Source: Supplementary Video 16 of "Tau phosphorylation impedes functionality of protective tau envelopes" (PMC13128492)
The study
The authors use purified proteins and cultured cells to ask how phosphorylation of tau, an axonal microtubule-associated protein, affects its cooperative layers ("envelopes") on microtubules and how microtubules respond to the severing enzyme katanin.

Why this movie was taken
It is a cell-free TIRF assay at room temperature comparing two kinds of microtubule, made from porcine brain tubulin and fixed to glass: GMPCPP microtubules and taxol-stabilized microtubules. Both carry similar densities of dephospho-tau (30 nM human tau-mCherry from insect cells, phosphatase-treated; cyan). Katanin-GFP (500 nM; yellow) is added with tau kept in solution. The caption puts addition at t = 0, the matching figure legend at 40 s. Microtubules have no colour of their own here; tau marks them. Single panel; the frames do not label which microtubule is which type. The printed clock runs from 00:00 to 10:00 min over 121 frames (about 5 s apart if evenly spaced). Scale bar 2 µm.

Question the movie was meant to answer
What happens to each type of tau-covered microtubule over time once katanin is present?

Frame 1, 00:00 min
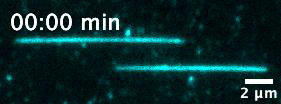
Two stabilized microtubules fixed to glass, about 12 and 11 µm long, carry tau along their whole length, and no katanin signal is detectable on either. This is the intact, pre-severing state, whether katanin has just been added or is still to come. Tau-mCherry marks both lattices continuously and at similar brightness over most of their length, with no gap or sharp envelope boundary; only the left 2 to 3 µm of the lower one carries less tau, falling gradually to roughly 60% of the level further along. Scattered spots off the microtubules are probably tau stuck to the glass.

Tau binds along protofilaments and exchanges with the pool in solution. In other work, tau forms cooperative envelopes on taxol microtubules by compacting their reversibly expanded lattice, whereas GMPCPP holds the lattice irreversibly extended, so tau there binds without a true envelope (PMC13619133); envelopes have also been reported to exclude severing enzymes. Phosphatase treatment removes phosphates that would otherwise weaken tau's binding and cooperativity. Katanin is a AAA ATPase that assembles into hexamers, grips tubulin tails and pulls subunits out until the microtubule breaks.

Because tau density is matched, the experiment asks whether coverage alone protects, or whether tau must also be organized as an envelope on a permissive lattice. If organization matters, katanin should accumulate on and cut one microtubule while sparing the other. Tau brightness cannot yet tell which is which.

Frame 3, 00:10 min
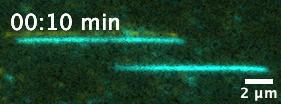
Katanin has reached the chamber and is already binding selectively: between 00:05 and 00:10 its diffuse signal rises across the field, and a faint katanin line appears along the upper microtubule but not the lower one. This line matches that microtubule's length and orientation but is displaced by nearly 1 µm, mostly along its axis. The sample probably moved between the two channel exposures during the addition, because glass-bound tau spots are also smeared in this frame, so I read the line as katanin on this lattice. Arrival by 10 s resolves the timing for this clock: the first two frames precede visible katanin.

Since both microtubules carry tau, coverage alone does not seem to keep katanin off. The upper one is probably GMPCPP, with tau leaving tubulin tails accessible, and the lower one probably taxol-stabilized under a cohesive envelope. Neither is cut yet, as expected if katanin must first accumulate and assemble before extracting tubulin. Tau already falls by roughly a tenth on the upper microtubule but hardly at all on the lower one. That could be the first tau giving way to katanin, although movement and focus in this one frame make it weak evidence.

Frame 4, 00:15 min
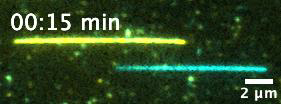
Katanin has loaded along the whole upper microtubule within about 5 s, going from a faint line to a bright, nearly continuous coat from end to end. Binding everywhere at once, with no spread from a tip or defect, suggests that tubulin tails are accessible along the entire lattice. Tau is not yet gone there: its signal has fallen to roughly half of the starting level along the full length, while tau on the lower microtubule is almost unchanged. Katanin is therefore probably displacing tau all along this lattice as it loads, and the two share it for a moment. This is what non-cohesive tau on GMPCPP should allow.

The lower microtubule keeps its tau and gains almost no katanin beyond small spots, one near its tau-poor left end, in the same 500 nM bath. That strengthens its reading as taxol-stabilized and envelope-protected. Neither microtubule is visibly cut or shortened, so binding and tau loss precede severing.

The katanin line now coincides with the microtubule, which supports sample movement as the cause of its earlier offset.

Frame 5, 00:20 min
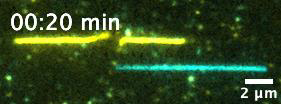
Katanin has now severed the upper microtubule. Within 5 s of becoming fully coated, and about 10 s after katanin was first detectable there, the lattice breaks a little past its middle, leaving a gap of roughly 0.8 µm. Both outer ends stay where they were, so this is internal severing and not depolymerization from the tips. Katanin probably extracted enough tubulin locally for the tube to fail. The gap may overstate the loss, because the new ends have moved.

The left fragment's new end swings aside and looks blurred, while the right fragment's end hooks the opposite way. This suggests that both are flexible stretches between glass attachments, moving or partly leaving the TIRF field. The remaining lattice keeps its katanin coat, so more cuts are likely.

The lower microtubule keeps its length and tau, with katanin only in spots near its ends. Exclusion now goes with survival, supporting the envelope reading, though lattice identity remains inferred.

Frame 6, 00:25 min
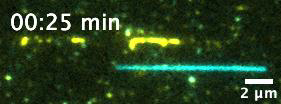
Katanin is now dismantling the upper microtubule by cutting it at many sites. The left fragment, nearly 7 µm long 5 s ago, is reduced to two katanin-bright remnants of about 0.5 and 1 µm, with only faint specks between them. Erosion from the single break could not leave such islands, so several cuts must have occurred within one interval. GMPCPP lattices are not prone to rapid depolymerization, so katanin probably both extracted tubulin and freed short pieces that diffused away, while the remnants stayed where they were held to the glass.

The right fragment is shortened at both ends to about 3.6 µm. Its hooked inner end, and a new sag and narrowing toward its outer end, suggest weakened lattice or loosened attachment, perhaps before further cuts.

The lower microtubule keeps its full length and continuous tau, without a katanin coat. The same katanin bath has thus removed over half of one microtubule while visibly sparing the other.

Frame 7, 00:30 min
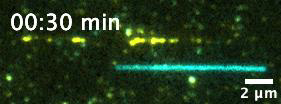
Katanin has now cut the right fragment of the upper microtubule into three pieces: two bright ones about 1 µm long and a dimmer outer one of roughly 0.6 µm. The outer gap opens where the fragment had narrowed 5 s earlier, which supports reading that narrowing as a lattice already losing tubulin before it failed. The inner gap lies within what had looked like an almost continuous katanin coat, so a bright coat does not mean the lattice beneath is intact.

The pieces stay close to the original line, probably held by their glass attachments. The hooked inner end has partly straightened or been trimmed, and the leftmost remnant has swung toward the microtubule axis, as a short, loosely tethered piece might. The outer piece's dimming probably reflects loss of lattice, and the katanin bound to it, although tilting out of the TIRF field could contribute.

The lower microtubule remains uncut, with continuous tau and no katanin coat, so its protection persists while severing continues nearby.

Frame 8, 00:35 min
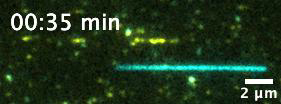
Katanin is now consuming the remnants of the upper microtubule, which mostly dim and thin in place. The two left remnants lose much of their katanin signal, and the small specks between them and beyond the right-hand cluster largely disappear. Bound katanin needs lattice to hold it, so this probably reports continued tubulin extraction and release of tiny pieces. Bleaching or defocus alone fits poorly, because one piece about 1 µm long stays bright between fading neighbours.

The hooked inner piece breaks into dimmer spots, while faint katanin signal bridges the gaps beside the bright piece. Those gaps may therefore have contained sparse or mobile lattice, making the earlier count of three fully separate pieces less certain. No tau line returns on the remnants despite tau in solution, consistent with little lattice remaining to bind.

The lower microtubule keeps its tau and essentially its full length, still without a katanin coat.

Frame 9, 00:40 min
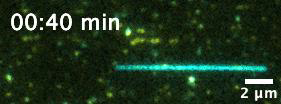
Katanin has nearly finished destroying the upper microtubule, about 30 s after it was first detected there. The second left remnant has almost vanished and the outermost one is only a faint smear, so katanin has probably removed most of the lattice that still held it. The piece that had stayed bright now fades too and shrinks to roughly 0.7 µm, so it was being consumed later and was not resistant. Stationary spots on the glass, including one just below the intact microtubule, keep their brightness, which argues against defocus or general bleaching.

The faint katanin bridge toward the outer piece is gone, suggesting it marked sparse lattice or transiently bound enzyme. About 2 µm of dim fragments remain from an original 12 µm.

The lower microtubule retains its length and continuous tau without a katanin coat. With severing almost complete by 40 s, the legend's 40 s addition time cannot apply to this printed clock.

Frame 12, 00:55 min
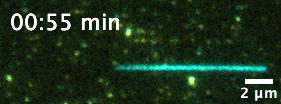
Katanin has now removed essentially all of the upper microtubule, about 45 s after it was first detected there. The piece that had stayed bright longest is nearly gone by 00:45, while part of its inner neighbour persists as a stub of roughly 0.5 µm until 00:50 and then fades to faint specks. Remnants thus disappear piece by piece, in no order from one end, as expected if the last tubulin in each is extracted or drifts off independently. The specks left along the old track are hardly brighter than spots elsewhere on the glass, so they could be residual tubulin with katanin or simply glass-bound enzyme. The enzyme's coat is lost with its lattice, while the chamber still holds katanin.

The lower microtubule keeps its length and continuous tau, with no katanin coat. Tau stays thinner toward its left end, as before, and this has not spread into a gap. If its lattice were to fail, that less-covered end would be a likely entry point.

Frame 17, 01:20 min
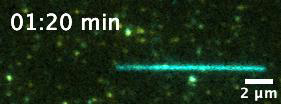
The surviving lower microtubule keeps its interior closed to katanin over these 25 s, but its right, tau-rich tip may be starting to shorten. Until 00:55 that tip held within 0.03 µm; by 01:20 it lies about 0.1 µm further in relative to fixed spots on the glass, leaving about 10.6 µm covered by tau. The shift is below optical resolution, so it is tentative, but it exceeds the earlier scatter and the left tip does not move. Tubulin leaving the end would look like this, and so would tau leaving a bare tip.

Tau remains continuous and no katanin coat forms. This microtubule has now lasted about 70 s since katanin arrived, whereas the upper one broke within about 10 s of katanin first being detected on it. Tau there probably exchanges with the solution pool, so departing molecules may be replaced before katanin can gain a foothold. The less-covered left end still has not become an entry point.

The specks along the destroyed microtubule's track thin further and flicker like those elsewhere on the glass, so little or no lattice probably remains. With no susceptible microtubule left in view, continued survival is weaker evidence for protection than survival during the first minute.

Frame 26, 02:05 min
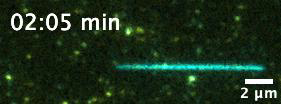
The surviving microtubule still resists internal cutting, while its right tip continues to move in slowly, by a further 0.1 µm or so over these 45 s. The tau-covered length is now about 10.5 µm, and the left, tau-poor tip has not moved, although its tau dims and recovers from frame to frame. Continued movement in one direction makes real loss at the tau-rich end likelier, though whether tubulin or only tau is leaving cannot be told. The microtubule has now lasted about 115 s since katanin was first detected, more than ten times as long as the other one took to break.

Tau along the interior has dimmed by several per cent without a gap. Glass-bound tau also fades, so bleaching probably contributes, and thinning of the layer cannot be excluded; katanin has not entered in either case.

A faint katanin-containing spot recurs at one place on the upper edge of the microtubule, left of its middle, without growing. It could be enzyme on the neighbouring glass or a few molecules on the lattice. If they are on the lattice, isolated binding has not been enough to start invasion. Persistent katanin spots on the glass show that the label remains detectable, but not that the enzyme is still active.

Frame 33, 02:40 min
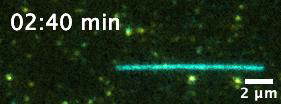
The surviving microtubule has now kept its interior closed for about 150 s since katanin was first detected, while its right tip creeps further in. That tip now lies about 0.2 µm inside its starting position, measured against the glass, and the left tip has not moved, leaving roughly 10.4 µm covered by tau. The better-covered end is therefore the one losing length, so local tau brightness alone does not decide which end is vulnerable; end polarity could matter. Tau at the thinner left end is fairly even again by 02:40 after a dimmer spell, which fits fluctuating occupancy or imaging noise better than progressive loss. The faint katanin-containing spot on the upper edge persists without spreading, and no katanin coat forms.

A new bright katanin-containing spot appears abruptly between 02:25 and 02:30, about 0.7 µm beside the microtubule and some 1.7 µm from its right end, and then stays put. It is probably enzyme, perhaps a small aggregate, sticking to the glass from solution. Labelled katanin therefore still seems to reach the surface close to this lattice, which makes complete depletion a less likely reason for survival. Its arrival does not show that the enzyme is still active.

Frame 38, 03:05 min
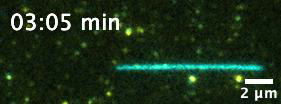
The surviving microtubule stays uncut through another 25 s, now about 175 s since katanin was first detected, and its only visible loss is at the right tip. That tip is now about 0.3 µm inside its starting position and the left one has not moved, leaving about 10.3 µm covered by tau. Tau remains continuous and no katanin coat forms.

The pace since the first minute, roughly 2 nm per second, matches what katanin does to bare ends in other work: taxol-stabilized microtubules without tau shortened at about 2.2 nm per second with 250 nM katanin, against 0.24 without it, and the shortening did not need the tubulin tails that severing requires (PMC6618852). Katanin trimming an exposed end while the tau layer blocks severing is therefore plausible here, although this movie has no katanin-free control.

Faint katanin-containing specks appear on or beside the left half of the lattice, including the recurring one on the upper edge, but they neither spread nor leave a gap in tau. If some are enzyme on the lattice, binding there is probably too sparse to build up to severing.

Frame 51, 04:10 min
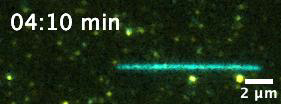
The surviving microtubule is still uncut about 240 s after katanin was first detected, and its right tip keeps shortening. That tip moves in by about 0.2 µm over these 65 s and is now about 0.5 µm inside its starting position; the tau-covered length falls to about 10.1 µm. The accumulated retreat now exceeds the resolution of the microscope, and nearby glass spots do not move with it, so tau or lattice is really being lost from this end. The left tip holds until about 04:00 and then lies perhaps 0.05 µm in, which is too little to interpret.

Tau remains continuous behind the retreating tip and no katanin coat forms, so the interior of this lattice stays closed to the enzyme. This fits slow erosion from a free end, and not internal severing. No katanin build-up is visible at the tip, so any enzyme working there is probably too sparse or brief to see. The recurring specks on the left half have still not opened a gap.

The katanin spot on the glass nearest the right end brightens strongly, probably by gathering more enzyme, which suggests that labelled katanin remains available.

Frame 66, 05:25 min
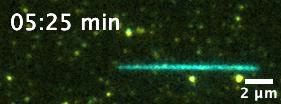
The surviving microtubule now loses a little tau or lattice at both tips, while its interior remains closed to katanin about 315 s after the enzyme was first detected. The right tip moves in by a further 0.1 µm or slightly more, and the left tip, which had barely moved, by somewhat less, leaving about 9.9 µm covered by tau. The left shift is below the microscope's resolution and tau is thin there, so fading at that tip could look the same; the accumulated retreat on the right, over 0.6 µm, is clear. Glass spots drift much less than this.

The right end may be somewhat slower than in the previous minute, but it has not stopped. If the retreat is lattice loss, tubulin is probably leaving the exposed ends, helped by katanin or not; tau dissociating at the tips is the alternative. No katanin build-up marks either end. Tau is still continuous between them, without a gap or katanin coat, so the loss is confined to the tips, unlike the many internal cuts that destroyed the other microtubule within a minute.

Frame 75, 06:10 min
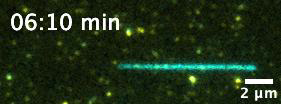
The surviving microtubule is still protected along its interior about 360 s after katanin was first detected, while its right tip goes on shortening. That tip moves in by about 0.1 µm over these 45 s, close to its average pace, while the left end and nearby glass spots stay essentially in place. The tau-covered length is now about 9.8 µm. The tip has retreated by more than 0.7 µm in all. Katanin could be removing tubulin at the free end, or tau could be leaving a bare tip that cannot be seen here. No katanin gathers there, and tau remains continuous behind it.

The katanin spot on the glass near this end dims sharply between 05:50 and 05:55, while its neighbour stays bright. Part of an aggregate has probably detached, so its earlier brightening was not lasting accumulation. The tip's pace does not visibly change with this loss, which suggests that this deposit is not what supplies the enzyme, if any, acting at the end.

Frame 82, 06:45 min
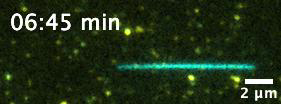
The surviving microtubule continues to lose tau-covered length at its right tip, while its tau layer still keeps katanin out of the interior about 395 s after the enzyme was first detected. The field drifts by somewhat under 0.1 µm in these 35 s, which moves both tips and the glass spots together and partly hides the change at the left tip; measured against the spots, the right tip moves in by about 0.1 µm, and the left by perhaps half as much. The tau-covered length, which drift cannot alter, falls to between 9.6 and 9.7 µm. The loss at the right end has therefore not paused.

Tau dims slightly at the left tip by 06:45, as it has before, and remains continuous along the interior with no katanin coat. Such slow, sustained loss at an end, with no internal gap, is what would be expected if the tau layer closes the lattice surface but cannot fully seal the end, where tubulin has fewer neighbours holding it.

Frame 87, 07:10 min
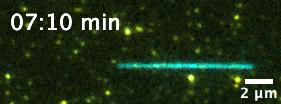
The surviving microtubule remains uncut over these 25 s, so its interior protection now extends to about 420 s after katanin was first detected. Tau stays continuous over roughly 9.5 to 9.6 µm, and no katanin coat or gap forms. The right tip moves in by about 0.05 µm, too little to judge in one interval but in line with its pace so far; the left tip holds. The left tip's tau, slightly dim at 06:45, is again about as bright as before, which supports fluctuating occupancy or noise there over progressive erosion.

A faint katanin-containing speck persists just beyond that left tip, but it sits slightly off the microtubule's axis and is therefore probably on the glass. Even if it marked enzyme on a short tau-free end, it has not advanced into the tau-covered lattice. The end with katanin signal close by is thus the one that barely moves, so a visible deposit beside a tip does not predict its loss.

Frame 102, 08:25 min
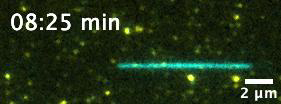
The surviving microtubule is still closed to katanin along its interior about 495 s after the enzyme was first detected, while its right tip keeps its slow, steady loss. That tip moves in by about 0.15 µm over these 75 s and is now about 1 µm inside its starting position; the left tip holds. The tau-covered length is about 9.4 µm. The retreat follows nearly a straight line in time, with deviations of only about 0.03 µm, so it looks like continuous loss and not rare large steps.

Katanin is probably helping tubulin leave the free end, though tau could instead be leaving a bare tip; no katanin collects there. Katanin-containing specks on the left half brighten somewhat but stay in fixed positions, without opening a gap or spreading. Several spots on the glass brighten as well, and in other work katanin spots on unprotected microtubules move and exchange quickly (PMC6618852), so these specks may be enzyme held on or next to the glass. If they are on the lattice, isolated binding still does not lead to severing.

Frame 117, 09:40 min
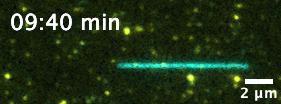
The surviving microtubule keeps losing tau-covered length at its right tip at an unchanged pace, while its interior stays closed to katanin about 570 s after the enzyme was first detected. The tip moves in by about 0.15 µm over these 75 s; the left tip shifts by about 0.05 µm or less. The tau-covered length is now about 9.2 µm, and glass spots do not move inward with the tip, so drift is not the cause.

If the lattice itself is shortening, the retreat since about 01:00 averages roughly 2 nm per second, or between three and four tubulin dimers per second from a 13-protofilament end. That is the pace reported for katanin acting on the ends of taxol microtubules and about ten times faster than without the enzyme (PMC6618852). The match favours katanin helping tubulin leave the end, but conditions differ and this movie has no enzyme-free control. The one-sidedness probably reflects end polarity, since the end that retreats is the better covered one. Tau remains continuous behind the tip, so loss is terminal, and about 86% of the starting tau-covered length survives.

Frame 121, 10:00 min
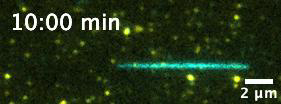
The surviving microtubule ends the movie uncut about 590 s after katanin was first detected, while its neighbour broke within about 10 s and was essentially gone by 00:55. Its right tip moves too little in these 20 s to measure a rate, and the tau-covered length is about 9.2 µm, or 86% of the 10.7 µm it had when katanin arrived. Nearly all of that loss is about 1.2 µm from the right tip, with some 0.3 µm from the left.

Tau thins over roughly the last micrometre at the left end at 10:00. With no later frame, this could be another fluctuation or the start of loss; katanin does not gather there.

Both lattices carried tau, so coverage alone did not protect. The contrast fits a cohesive envelope on taxol-stabilized lattice that closes the interior to severing and leaves the ends to shorten slowly. Lattice identity is still inferred, and one microtubule of each kind cannot exclude other differences between them.

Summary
Tau binds along microtubules, and katanin must reach tubulin to assemble and extract subunits. At 00:00 both stabilized microtubules carry tau along their length. Katanin appears by 00:10, earlier than a 40 s addition would allow on this clock, and selectively binds one microtubule. By 00:15 it coats that whole lattice while tau there falls to about half, and by 00:20, as the lattice first breaks, to between a quarter and two fifths. The microtubule is in scattered pieces by 00:30 and essentially gone by 00:55. The wide gaps show cutting at many internal sites, with remnants then consumed piece by piece.

The other microtubule shares the same bath but keeps continuous tau, gains no katanin coat and is never cut internally through 10:00. From about 01:00 one tip shortens almost steadily, by roughly 0.13 µm per minute, and from about 04:00 the other loses a little, so the tau-covered length falls from about 10.7 to 9.2 µm. This contrast fits a cohesive tau envelope that closes the interior but not the ends, whereas individually bound tau leaves tubulin accessible; the movie does not image cohesion directly.

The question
Partly answered. The two fates are unmistakable: one tau-covered microtubule is coated by 00:15, severed by 00:20, in pieces by 00:30 and gone by 00:55; the other is uncut at 02:05, 06:10 and 10:00, keeping about 86% of its tau-covered length. Tau coverage alone therefore did not protect.

Which type is which is not labelled. Prior work on envelopes (PMC13619133), and companion movies whose captions report severed GMPCPP beside protected taxol-stabilized or GDP microtubules, make the destroyed one probably GMPCPP and the survivor probably taxol-stabilized, but this movie cannot prove it. It shows one of each, with no tau-free or katanin-free control, and after 00:55 no susceptible lattice remains to confirm that katanin is still active.

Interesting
First, the survivor's loss is steady and concentrated at its better-covered end. Its pace, about 2 nm per second, equals that reported for katanin at the ends of taxol microtubules without tau (2.2, against 0.24 without the enzyme; PMC6618852), and that end activity did not need the tubulin tails used in severing. Tau may therefore block severing of the interior without stopping trimming of the end. I am confident that tau-covered length falls, and moderately so of the cause. Labelled tubulin, polarity marks and katanin-free or ATP-free controls would test it.

Second, tau drops by about half along the susceptible lattice as katanin loads, before a visible break, while tau on the survivor hardly changes. Katanin may displace non-cohesive tau without severing. My confidence is fairly good, because the tau signal can be read separately from katanin here. ATPase-dead katanin would test it.

Third, tau along the survivor's interior dims by about a fifth by 04:00 and then levels off, while tau on the glass keeps fading. The early dimming may be bleaching or thinning of the layer; the plateau would fit exchange with fresh tau from solution. My confidence is low. Photobleaching recovery on the protected microtubule would test it.

